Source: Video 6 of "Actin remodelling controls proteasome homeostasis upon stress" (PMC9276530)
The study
The authors ask how yeast cells select certain mRNAs for translation when the growth kinase TORC1 is inhibited. They follow the mRNA of Adc17, a chaperone that helps assemble the proteasome regulatory particle, and examine its relation to the actin cytoskeleton.

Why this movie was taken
After looking at fixed, phalloidin-stained cells, the authors turned to live-cell imaging. Red is Abp140-mKate2, used to visualise actin cables. Cyan is PCP-GFP, a coat protein that binds PP7 stem loops placed in the ADC17 mRNA. Live yeast (BY4741 background) were attached to a dish and imaged on an Airyscan confocal microscope at 30 °C. No drug treatment is stated for this movie. Single merged panel; 240 frames; the printed clock runs from 00:00 to 01:59, apparently min:s, so about 0.5 s per frame. Scale bar 3 µm.

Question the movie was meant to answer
Where is the ADC17 mRNA signal relative to the Abp140-labelled actin in a living cell, and how does this change over time, if at all?

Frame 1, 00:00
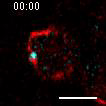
This is a living budding yeast cell, about 4 µm across, in which an mRNA and the actin cytoskeleton are followed together. In yeast, formins build actin cables that serve as tracks for myosin-driven cargo, while Arp2/3 builds short-lived cortical patches where endocytosis occurs. Abp140-mKate2 binds filamentous actin, marking cables best, though it can also label patches. PCP-GFP binds the PP7 loops in ADC17 mRNA, so many coat proteins on one or more transcripts make a bright focus; the focus reports RNA position, not translation. Adc17 helps assemble the proteasome regulatory particle, and holding its mRNA near actin could influence when it is translated. The movie tests whether the mRNA stays with actin, travels along it or only meets it by chance.

At the start, Abp140 outlines actin in strong, uneven stretches along one side of the cortex, with weaker signal elsewhere around the edge and little in the interior. One dominant ADC17 focus lies at this cortex, between a thin cable-like strand and a short, bright actin segment that it touches. The other GFP specks are too faint to call mRNA. No bud is evident, so the cell's polarity is unclear. Contact in one frame cannot separate binding from chance proximity; persistence will be more informative.

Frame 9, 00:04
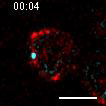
The ADC17 mRNA is being held at the cortex. Over four seconds its PCP-GFP focus wavers by only about 0.2 µm and ends almost where it began, still between the thin Abp140 strand and the short actin segment. Another yeast mRNP, tracked while it was free, diffused at about 0.04 µm²/s (PMC3281097), which would spread it over roughly 0.8 µm in this time, so the small excursions favour tethering or confinement, possibly within a larger RNA-protein particle.

Directed transport is not visible either. In other work yeast ASH1 mRNA, which is carried by a type V myosin, moves at 0.2 to 0.44 µm/s (PMC7650813) and vesicles at about 3 µm/s (PMC4480850), so even the slower cargo would have gone about a micrometre. Cables also flow as formins extend them, so the steady position suggests an anchored part of the actin network or another cortical structure.

The neighbouring Abp140 signal fluctuates in shape and strength, and the gap to the focus varies, while the mRNA stays put. Four seconds is shorter than a typical patch lifetime, so patch association remains possible.

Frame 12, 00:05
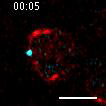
The ADC17 mRNA is still confined to the cortex, but its hold there looks looser than the earlier note suggested. In about 1.5 s the PCP-GFP focus shifts roughly 0.4 µm, mostly outward with a smaller component along the cortex, to the outer edge of the Abp140 outline. It leaves the short actin segment, nearly doubling the distance between them, yet stays near the end of the faint strand. This weakens the case for a fixed bond to that segment; attachment to the strand, or to an unlabelled cortical structure, remains possible.

The average speed, about 0.3 µm/s, lies within the 0.2 to 0.44 µm/s reported for myosin-carried ASH1 mRNA (PMC7650813) and at the lower end of cable growth rates (0.3 to 1 µm/s; PMC4480850), so pace alone excludes neither. But one short, mainly outward step does not establish either. Probably the mRNP is jiggling on a flexible tether, or the cortex itself is shifting, since the strand also moves slightly outward. With motion this fast, any delay between acquiring the two channels could exaggerate their separation.

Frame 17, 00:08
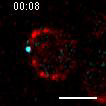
The ADC17 mRNA stays at the cortex but slides a short way along it. Its PCP-GFP focus holds within about 0.1 µm for the first second, moves roughly 0.25 µm over the next second toward the strong Abp140 stretch, then pauses. The main actin landmarks barely shift, so drift of the whole cell does not explain this. The focus ends about 1.1 µm from the short actin segment but still beside the faint strand, further weakening a fixed link to that segment.

The pace again falls near that of motor-carried yeast mRNA and of slow cable flow, so it cannot tell them apart, and a brief step and stop could equally be constrained diffusion along the cortex or a flexible tether. The focus also stays at the outer edge while nearly still, so acquisition delay alone is an unlikely cause of its offset from Abp140. More probably it occupies a weakly labelled part of the curved cortex. The actin around it keeps fluctuating without a clear link to the step.

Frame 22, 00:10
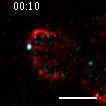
The ADC17 mRNA stays confined at the cortex, pausing and then taking another small step. Its PCP-GFP focus barely moves for about 1.5 s, then shifts roughly 0.2 µm over the last second, along the cortex toward the strong Abp140 stretch and slightly inward, ending at the tip of the faint strand that leads into that stretch. The direction matches the previous slide, so slow carriage with a flowing cable is possible, but two steps this small also fit a flexible tether or constrained diffusion.

The short actin segment it once touched brightens, breaks up and fades while the mRNA persists, so the mRNA does not depend on that segment for its position. These half-second changes are probably too fast to be actin turnover alone; weak signal or filaments crossing the focal plane likely contribute. Abp140 signal overlaps the focus only intermittently, consistent with close contact but not proof of binding. A second PCP-GFP spot appears toward the neighbouring cell in this frame alone, possibly another mRNP passing through focus.

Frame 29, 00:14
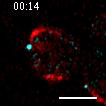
The ADC17 mRNA is still held at the cortex, but it now backtracks instead of advancing. Its PCP-GFP focus first holds position, then shifts about 0.2 µm along the cortex away from the strong Abp140 stretch, pauses for roughly a second and returns almost to its starting point beside the end of that stretch. This reversal weakens my suggestion of slow carriage on a flowing cable and favours jiggling on a flexible tether or within a small confined zone; a slight shift of the cell may contribute. Actin along the neighbouring cortex brightens and fades without releasing the mRNA.

Near the neighbouring cell, the second PCP-GFP spot dims and disappears. About two seconds later, a spot appears roughly 2 µm away, at the end of that cell's Abp140 stretch, and stays there for about a second. It could be the same mRNP captured near actin after diffusion or transport, or another entering focus; the gap leaves its identity unresolved.

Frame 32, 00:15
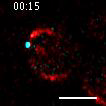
The ADC17 mRNA remains confined to the cortex, creeping toward the strong Abp140 stretch again. Its PCP-GFP focus moves about 0.2 µm in 1.5 s, along the cortex and slightly outward, in small steps of about 0.1 µm or less. This stays within the range of its earlier back-and-forth movement, so a flexible tether or small confined zone still explains it better than sustained transport. A faint Abp140 strand now lies between the focus and the strong stretch, sometimes reaching the focus and sometimes just inside it. The mRNA may be bound near a cable end, but it could equally be bound to the membrane or cortex beside it.

At the neighbouring cell, the second PCP-GFP spot dims, appears about 0.5 µm away at the tip of a thin Abp140 extension, then is lost. If this is one mRNP, its contact with actin was brief or it left the focal plane; the dim signal leaves both possible. The main focus is clearly the more stable of the two.

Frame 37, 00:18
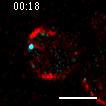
The ADC17 mRNA stays confined near the cortex but drifts back inward, in line with the actin rather than outside it. Its PCP-GFP focus takes four small steps, each about 0.1 to 0.15 µm, adding up to roughly 0.45 µm in 2 s, inward and along the cortex away from the strong Abp140 stretch. It then turns back by about 0.2 µm. The drift, just over 0.2 µm/s, could match slowly carried mRNA, but it runs opposite to the previous creep and soon reverses, so confined wandering on a flexible tether remains the simpler reading.

The strong stretch extends a faint end down to the focus, which sits at its tip for about a second. As this end moves slightly outward while the mRNA moves inward, whole-cell drift cannot explain the change, and the two are not rigidly linked. Contact with actin therefore looks repeated but loose.

At the neighbouring cell, a dim PCP-GFP speck recurs near the tip of the thin Abp140 extension, hinting at similar contact, though it is too weak to identify as one mRNP.

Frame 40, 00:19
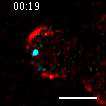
The ADC17 mRNA loosens from the cortex and makes its largest excursion since the previous note. Its PCP-GFP focus takes two steps of about 0.3 to 0.35 µm along the cortex, away from the strong Abp140 stretch, then turns about 0.2 µm inward and slightly back. It ends about 0.6 µm from where it began and inside the Abp140 outline, with no clear actin at the focus. The main actin stretches hardly move, so this is not whole-cell drift.

The first second averages about 0.6 µm/s, somewhat above the 0.2 to 0.44 µm/s reported for myosin-carried ASH1 mRNA (PMC7650813), so speed alone does not exclude a motor. Because the path turns and no labelled strand follows it, a long flexible tether or brief release followed by constrained diffusion seems likelier than transport. Carriage on a cable too faint to see remains possible. The confined zone I inferred from the smaller movements was too narrow. The focus also elongates back toward its previous position, probably because it moved during the scan. The speck at the neighbouring cell's actin tip is lost.

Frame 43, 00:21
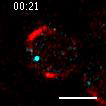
The ADC17 mRNA stays near the cortex without recoiling, then hops farther from the strong Abp140 stretch. For about a second its PCP-GFP focus only jitters, by roughly 0.1 µm per frame, just inside the actin outline. It then jumps about 0.45 µm along the cortex in one half-second step, while the main actin stretches hold almost still.

Just before the jump, a faint curved Abp140 strand reaches from the strong stretch to the focus; afterwards only weak, broken signal lies behind it. The mRNP may have touched this strand and slid or detached. The step, near 0.9 µm/s, is at the top of reported cable growth rates (up to about 1 µm/s; PMC4480850) and above the average speed of myosin-carried ASH1 mRNA. It could be a short motor-driven run, but a single hop after jitter fits loosely confined diffusion equally well. The lack of a quick return makes a short elastic tether less likely.

At the neighbouring cell, a dim PCP-GFP spot reappears for two frames near the end of the actin stretch, again suggesting proximity but not binding.

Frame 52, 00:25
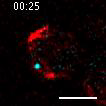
The ADC17 mRNA keeps moving along the cortex, away from the strong Abp140 stretch and toward the actin segment beyond it. After a pause of about a second, its PCP-GFP focus takes two steps of about 0.1 to 0.15 µm, then nearly vanishes, leaving a dim streak along the cortex. A second and a half after it was last bright, it reappears some 0.55 µm farther on, then hops about 0.35 µm sideways, out toward the cortex, and pauses. Bleaching or RNA decay would not recover this way, so the same mRNP probably left the focal plane briefly, possibly while moving.

The net shift, about 0.6 µm, averages 0.15 µm/s and continues the previous direction, but the outward hop shows that the path is not one smooth run. A single short tether now explains it poorly. Sliding along cortical actin, slow carriage or constrained diffusion all remain possible. The main actin stretches stay put, ruling out cell drift.

Almost no Abp140 signal coincides with the mRNA itself while it moves. By the end, weak Abp140 signal runs from the lower segment to beside the focus, so the mRNP may have met a new strand, but its stop cannot yet be attributed to binding. The neighbouring cell's spot is gone.

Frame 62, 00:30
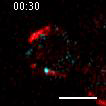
The ADC17 mRNA travels on along the cortex and meets the actin segment it was approaching, coming to rest at the end of an Abp140 strand. Its PCP-GFP focus creeps about 0.4 µm in the first 2 s, pauses beside the strand for about a second, dims sharply for one frame, then steps about 0.3 µm right onto the strand's near end. The dimming is probably another short trip out of focus.

The net shift, nearly 0.8 µm, keeps the direction and average pace (about 0.17 µm/s) of the previous interval, while the strong Abp140 stretch stays still. This persistence makes directed movement along cortical actin more plausible, although constrained diffusion with pauses still fits. Meanwhile the actin segment changes from a compact spot into a slanting strand, so filament rearrangement may also have helped close the gap.

Contact over the last second or so supports capture at a cable end, but proof of binding would need the two to move together. A dim PCP-GFP spot reappears briefly near the neighbouring cell's actin.

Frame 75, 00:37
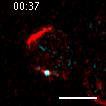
The ADC17 mRNA becomes more closely engaged with actin and settles there. Its PCP-GFP focus first moves about 0.4 µm along the Abp140 strand in 2 s, dims for about a second, then reverses and drifts back and slightly outward. From about 00:35 it stays within roughly 0.1 µm, ending only about 0.2 µm from where it began. This reversal weakens my case for directed movement along cortical actin; a search along the strand followed by capture fits better.

Abp140 signal lies beside or just outside the focus at first, but overlaps it from about 00:32, around the time the forward movement ends, and in almost every frame after that. GFP bleed-through is an unlikely cause, since the focus was just as bright earlier without such overlap. The strand alongside becomes weak and patchy while Abp140 remains at the mRNA, so the mRNP is probably held on a short cable segment or a cortical patch. Filaments shifting through the focal plane could look similar. Overlap with stillness is the strongest sign of association so far, but the two have yet to be seen moving together.

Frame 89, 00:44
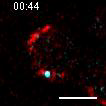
The ADC17 mRNA is now firmly held at the cortex, in its longest quiet spell so far. For 7 s its PCP-GFP focus stays within about 0.2 µm, with no net travel along the cortex, after earlier covering more than that in single half-second steps. This supports capture over a chance pause.

The Abp140 strand persists on both sides of the focus, brightening and breaking as it does so. At the mRNA itself, Abp140 signal varies but does not disappear: it is strong from 00:37 to 00:41, weaker at about 00:42 and 00:44. Averaged over these frames it is brighter at the mRNA than a little more than half a micrometre away along the cortex in either direction, so the mRNA sits on an Abp140-rich spot rather than anywhere along the strand. This strengthens the case that cortical actin holds it.

Cable flow at rates reported elsewhere would carry cargo 2 µm or more in this time, so the mRNP is probably not riding a flowing cable. A short anchored actin segment fits better, though a patch or a cortical structure beneath it remains possible.

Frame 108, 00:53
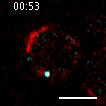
The ADC17 mRNA stays captured at the cortex, extending the hold that began near 00:35 to about 18 s. Its PCP-GFP focus drifts about 0.2 µm by 00:49, inward and toward the strong Abp140 stretch, then returns to its starting point by 00:53. Such slow recoil suits an elastic tether or small confined zone better than cable-borne transport.

Abp140 stays at the focus in essentially every frame, strongest from about 00:48 to 00:50 and weakest near 00:52. The flanking strand rearranges and is faint by 00:53, yet Abp140 persists at the mRNA, so the anchor is probably a stable local piece of cortical actin, or a cortical structure that actin also binds. The hold also outlasts the actin phase typical of one endocytic patch in other work.

A second, dimmer PCP-GFP spot appears at 00:50, about 0.5 µm beyond the end of the strong stretch. It is barely detectable at 00:52 and back nearby at 00:53. This may be another mRNP with fewer coat proteins or partly out of focus, near actin but not clearly touching it.

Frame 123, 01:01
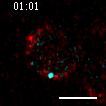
The ADC17 mRNA remains captured at the cortex, extending its hold to about 26 s, while the actin around it is remodelled. Its PCP-GFP focus stays within roughly 0.2 µm until about 01:00, then moves a further 0.15 µm or so along the cortex, away from the strong Abp140 stretch. So small a late shift still fits a flexible tether or confined zone and does not establish transport.

Abp140 overlaps the focus until about 00:58, then for the first time in this hold begins to lapse, falling away at 00:59 and again at 01:01. By then the focus fills a gap between weak actin on one side and a short segment on the other. The mRNA thus stays while its own actin signal weakens, so the visible overlap may not be the whole anchor.

The strong stretch shortens and breaks into a compact spot with faint remnants. Actin near the mRNA and in the neighbouring cell does not fade in parallel, so bleaching alone is unlikely; probably filaments disassemble or leave focus. The mRNA's anchor evidently does not require that stretch to stay intact. The second PCP-GFP spot is too faint and intermittent to follow.

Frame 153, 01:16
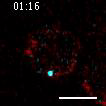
The ADC17 mRNA remains captured at the cortex, extending its hold to about 41 s, but the hold has become looser. Its PCP-GFP focus dims and spreads from 01:03, is almost lost at 01:04, and is fully bright again only by about 01:09, probably because it slipped partly out of focus. During this time it lies up to about 0.2 µm farther along the cortex. It then swings back nearly 0.5 µm by 01:12, toward the former strong stretch, and ends about 0.2 µm from its 01:01 position. Such a swing and return fits a flexible tether or confined zone rather than transport.

Abp140 overlaps the mRNA in about half the frames, strongly at 01:06 and 01:11, and is largely gone from it at 01:15. A short actin segment adjoins the mRNA on its outer side until about 01:08, when it fades into weak signal and separate spots farther along the cortex. The actin nearby thus turns over or shifts through focus while the mRNA stays, favouring repeated contact over one lasting bond, unless dim filaments or the cortex itself anchor it.

The former strong stretch goes on dimming, by about a third, and its remnants shift nearly a micrometre along the cortex toward the mRNA without capturing it.

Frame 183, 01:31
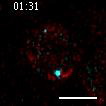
The ADC17 mRNA gives up its fixed position but not its place at the cortex. Its PCP-GFP focus moves about 0.85 µm by 01:23, along the cortex away from the former strong stretch. It stops beside actin until 01:28, then slips back about 0.25 µm by 01:31. The cell outline stays largely in place, so drift cannot explain most of this. A single short tether or small fixed zone, which I favoured for the long hold, now looks too rigid; release and recapture, or slow sliding, fits better.

The advance averages about 0.12 µm/s, slow for motor-driven or flow-borne cargo in other work, and reverses, so transport is not established.

Abp140 signal lay ahead of the mRNA at 01:16, was broken at 01:18 and 01:21, and brightened into a curved strand whose near end met the focus at 01:23. By 01:31 the mRNA sits between two actin segments. The strand's near end also appears displaced along the mRNA's path, hinting at shared movement, but its gaps prevent tracking it.

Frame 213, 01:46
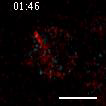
The ADC17 mRNA moves inward from the cortical actin it had sat beside and fades from view. Its PCP-GFP focus holds within about 0.15 µm until 01:36, touching Abp140 signal at 01:33, then moves inward to about 0.55 µm from its 01:31 position by 01:43. It flattens from 01:38 and dims from about 01:39. Averaged over a few seconds, a faint smear can still be followed to roughly 0.75 µm inward by about 01:45, but it cannot be identified at 01:46. The Abp140 strand stays behind at the cortex, fairly continuous at 01:38 but patchy later, so the mRNA is not rigidly bound to it.

Leaving the focal plane is the likeliest explanation: the smear broadens and drifts steadily rather than vanishing, and sliding along the curved cortex toward the top or bottom of the cell would look like inward movement with dimming. The imaging plane has probably shifted too, because Abp140 signal rises inside the cell outline as the outline itself dims, a compact cortical spot fades by 01:41, and a cable-like strand about 1.3 µm long becomes visible inside the opposite cortex by 01:46. Actin turnover could contribute. Neither bleaching nor RNA decay would move the focus.

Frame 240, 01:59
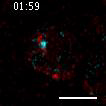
A bright ADC17 mRNP comes into focus on the cable-like actin strand and moves along it. Before that, averaging over about 3 s shows a faint, blurred PCP-GFP smear about 0.3 µm from the strand's inner end from 01:48 to 01:51, some 0.7 µm from where the fading mRNA was last traced at 01:45. The smear almost disappears near 01:53, then lies on that end by 01:54 to 01:56. A compact focus appears on the strand at 01:57 and lies about 0.5 µm farther along it, toward the cortex, at 01:58, where it stays to the end. It is probably the original mRNP returning through another plane, though short gaps leave a second mRNP possible. This makes RNA decay an unlikely cause of the earlier loss.

The last shift, about 0.5 µm in a second, is close to the 0.2 to 0.44 µm/s reported for myosin-carried ASH1 mRNA (PMC7650813), and for once it follows a visible strand. One step cannot establish transport, because the strand itself shifts inward by 01:53, shortens and re-forms, and tilting through the focal plane could also move the signal.

An Abp140 arc brightens along the cortex where the mRNA had been lost, from about 01:54, and shrinks to a compact spot only in the last frame. Another bright PCP-GFP spot, outside this cell, comes and goes between 01:53 and 01:58 with at most faint actin beside it.

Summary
Yeast actin cables carry cargo and anchor structures at the cortex. Here Abp140-mKate2 marks that actin and PCP-GFP marks ADC17 mRNA. One bright mRNP began at the cortex between actin segments (00:00), then jittered back and forth near the strong Abp140 stretch (to about 00:18). It next moved just over 2 µm along the cortex, in hops and pauses, with almost no Abp140 at the mRNA itself until it met the actin segment beyond (00:18–00:30). After a short search along that strand, Abp140 overlapped it (from 00:32) and it settled, staying within about 0.6 µm for about 41 s (00:35–01:16). Abp140 stayed at the mRNA until about 00:58, then came and went. The mRNP moved on about 0.85 µm as overlap was lost (01:16–01:23), stopped beside another strand, then moved inward and faded (01:31–01:46). A faint smear leads toward a cable-like strand, where a bright focus, probably the same mRNP, appeared and moved about 0.5 µm along it (01:57–01:58). Probably the mRNP alternates between roaming and capture at actin-rich cortex. Neither motor-driven transport nor translation was demonstrated.

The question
The movie answers this partly. While in view, the main ADC17 focus stayed mostly at or near the cortex, often touching actin or sitting near a strand's end (00:00, 00:14, 00:30, 00:53, 01:59). The relationship changed: Abp140 was near but inconstant at the start (00:00–00:18), absent from the mRNA during most of its main travel (00:18–00:28), present in nearly every frame of the early hold (00:32–00:58), intermittent late in the hold (00:59–01:16), and absent as it moved on (01:16–01:22). As the focus moved inward, the cortical actin stayed behind (01:36–01:43). Overlap thus accompanied the firmest hold, but binding, dependence on actin and transport remain unproven, because this is one cell, apparently in one plane, without actin disruption or a control mRNA. It also cannot test TORC1 inhibition.

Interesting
First, the mRNP was mobile when Abp140 was absent and quiet when it overlapped: its mean squared displacement over one second was about ten times larger at 00:18–00:32 than during the hold. This resembles the diffusion and capture proposed for LAS17 mRNA at the yeast cortex (PMC3281097). I am fairly confident of the pattern, but actin may mark the anchor rather than be it, because the looser late hold outlasted continuous overlap. Adding latrunculin, with an ER or eisosome marker, would test this.

Second, the mRNP moved around the cortex rather than through the interior (00:18–00:30). Its net travel, over 2 µm, was about twice that expected from its own half-second jitter, hinting at a directed component, though I chose this interval because it moved. Fast 3D tracking in wild-type and conditional formin or myosin V mutants could separate surface diffusion, sliding and carriage, and would also test the late movement along the strand (01:57–01:58).

Third, one focus was usually much brighter than the other spots in this cell, such as the dim one at 00:53. It may hold several transcripts, or PP7 fragments protected from decay by PCP. Focus depth could also explain the difference, so confidence is low. Single-molecule FISH against the coding region and PP7 loops would count transcripts and test their integrity.

